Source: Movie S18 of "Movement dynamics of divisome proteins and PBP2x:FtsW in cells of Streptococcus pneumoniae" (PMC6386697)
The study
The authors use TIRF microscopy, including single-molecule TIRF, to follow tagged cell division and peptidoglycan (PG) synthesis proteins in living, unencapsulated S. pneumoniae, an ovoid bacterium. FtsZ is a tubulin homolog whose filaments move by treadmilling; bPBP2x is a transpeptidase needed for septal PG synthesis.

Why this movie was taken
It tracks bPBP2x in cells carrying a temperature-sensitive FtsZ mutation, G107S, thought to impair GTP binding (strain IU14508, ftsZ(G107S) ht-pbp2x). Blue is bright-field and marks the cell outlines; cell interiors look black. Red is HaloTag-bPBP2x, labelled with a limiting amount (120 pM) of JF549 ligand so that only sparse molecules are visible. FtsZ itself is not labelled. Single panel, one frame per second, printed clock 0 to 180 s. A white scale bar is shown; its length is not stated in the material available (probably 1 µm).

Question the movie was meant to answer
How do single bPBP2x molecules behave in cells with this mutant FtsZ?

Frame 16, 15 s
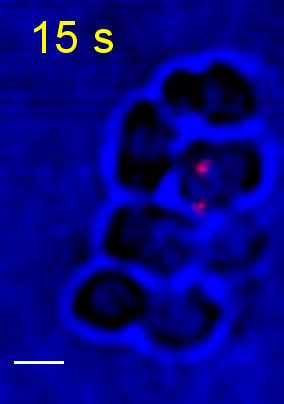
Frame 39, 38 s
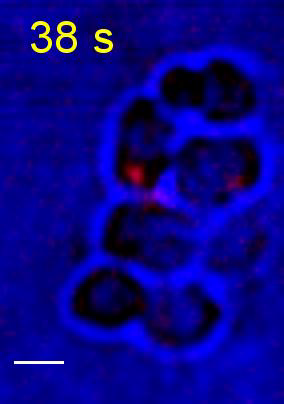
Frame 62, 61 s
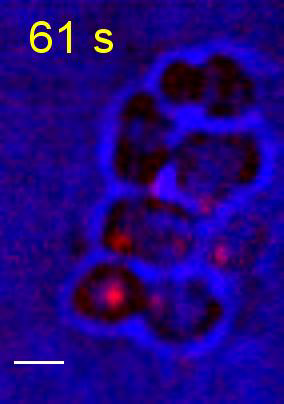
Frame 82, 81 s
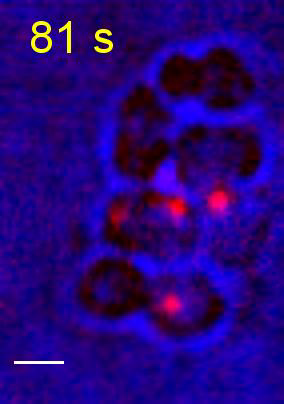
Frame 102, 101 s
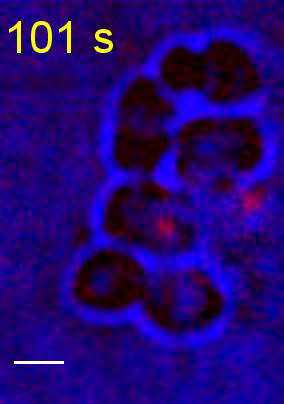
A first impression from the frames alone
The only sustained slow bPBP2x run goes along the pair's long axis instead of around a septum. Seen: one signal persists and moves away from the cleft in small one-way steps, about 0.3-0.4 µm in about 25 s (assuming a 1 µm bar), while other signals jump tenths of a micrometre per second. The supplement of this study already mentions long-axis movement from this movie, so the event is not new, but its track is unexplained. Inference: a working synthase may be following a misplaced or tilted wall-synthesis plane, or a peripheral-type track, so G107S would misdirect the track and leave the motor intact. Caution: the lateral shift is plain in the raw frames, but part of the along-axis direction comes from subtracting the cluster's drift. Drift runs mostly across the path, so a dye stuck to glass does not explain the lateral travel.

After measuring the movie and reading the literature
Wall enzyme runs along, not around, cell
In one pneumococcal cell pair with a faulty FtsZ division protein, one wall-building enzyme molecule glides steadily from the cleft toward the middle of the daughter cell rather than across it, and the source paper already shows and plots this same run.

The tests that would settle the cause cannot be run here: nothing marks FtsZ or new wall beneath this track, and there is one such run in one cell pair. What follows is an account of one molecule.

Pneumococci build their cross-wall with the enzyme pair bPBP2x:FtsW, which normally travels around the division ring at about 20 nm/s. Does one labelled molecule in an FtsZ(G107S) cell travel along the cell instead?

In the pixels, yes. A spot appears beside the cleft of the lowest pair at about frame 55, fits well from frame 60, and vanishes after frame 83. With the stated 1 µm bar it advances 350 nm sideways in raw pixels, and moves at 15-17 nm/s in a directed path after registration. The cluster drifts nearly 1 µm upward but hardly sideways, so drift cannot explain the sideways run, though the slope of the path depends on registration. The reader's start frame, 47, is early.

The same detector was run on other movies. In wild type (S16), four of four directed runs, at three sites, lay 70-89° from the long axis, that is, around the ring. Of two directed D214A runs (S20), one lay at 79° and one, at a pole edge, at an ambiguous 42°. The G107S run lies 10° from the pair axis. One against none of four is too few to blame the mutation. Under methicillin (S22) most spots stayed put, but a few drifted 100-290 nm with weak direction.

The best reading is a processive synthase on a misplaced or tilted plane. Its speed falls within the published range for mutant and wild type, although my pipeline made it faster than three of the four wild-type runs. The daughter is nearly round, so a ring of its own next division, seen obliquely, remains a serious rival; streaming FtsZ/EzrA filaments are less likely.

None of this is new. SI Fig. S22C shows this same pair, the same arrow and a kymograph of the same streak, titled as FtsZ(G107S) affecting the plane but not the velocity of bPBP2x. Fig. S21 shows misplaced wall synthesis in a related G107S strain, which supplies the explanation the first reader called missing. In B. subtilis, a comparable FtsZ(G106S) mutant did not move the synthase off axis.

Verdict: a real observation, already the source paper's own illustrated result. How often such runs occur, and whether new wall lies under them, remains open.

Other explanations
1. Ordinary ring of a rotated, near-round daughter seen obliquely (about 22%). For: fits to the daughter alone give 1.3 x 1.6 µm with an unreliable axis, so the run could circle that cell's own next division plane. Against: it starts at the cleft and the pair axis is 10° away. Needs a ring marker; cannot be run here.
2. Carriage by FtsZ/EzrA filaments streaming from septum to daughter (about 8%). For: EzrA streams this way in ΔmapZ and rarely (about 1%) in wild type. Against: the paper ties bPBP2x movement to synthesis, not treadmilling. FtsZ was not imaged.
3. A peripheral-type track (about 4%). No marker here; peripheral synthases also move around septal rings (PMC12214887).
4. Drift, stuck dye or registration artefact (about 4%). Against: raw x travel is 350 nm with almost no lateral drift. For: the slope of the path does depend on registration.
5. Chance diffusion (about 2%). Against: R2 0.96 over 24 frames, MSD exponent 1.5-1.8.

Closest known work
PMC6386697 (opened), nearest: the source paper; same molecule, same cell pair, same kymograph. Left as new: only my fitted path, drift test and angle comparison.
PMC10994842 (opened): B. subtilis PBP2B in treadmilling-impaired FtsZ(G106S). Related test; median off-axis displacement was within 2 nm of control, so no misdirection was found. Different species and measure.
PMC12214887 (opened): pneumococcal PBP2x at 19.8 nm/s around the division site plus diffusion; PBP2b and RodA also circumferential. Passages read show no axial runs and no FtsZ mutant.
PMC10994846 (abstract only, from search): S. aureus FtsW/PBP1 moves processively, independent of FtsZ treadmilling.

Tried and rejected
Drift and stuck dye: rejected for the sideways travel by raw, global and local registration. Noise linking: the same detector found visible directed runs in S16 and S20, and mostly static spots under methicillin, with a few weakly directed tracks there. Daughter-cell axis by ellipse fit: dropped because rays toward the neighbour locked onto wrong edges; the pair mask was used instead. S20 run from frame 98: 42° off axis at the pole edge, left unclassified. S17: outlines too noisy. Brightening as approach to the glass: not used, because the background rises too. Literature: seven searches found no other report of axial bPBP2x runs in an FtsZ mutant; not an exhaustive search. Missing tests that cannot be run here: frequency of axial runs in G107S versus wild type, and FtsZ/EzrA or FDAA imaged with the track.

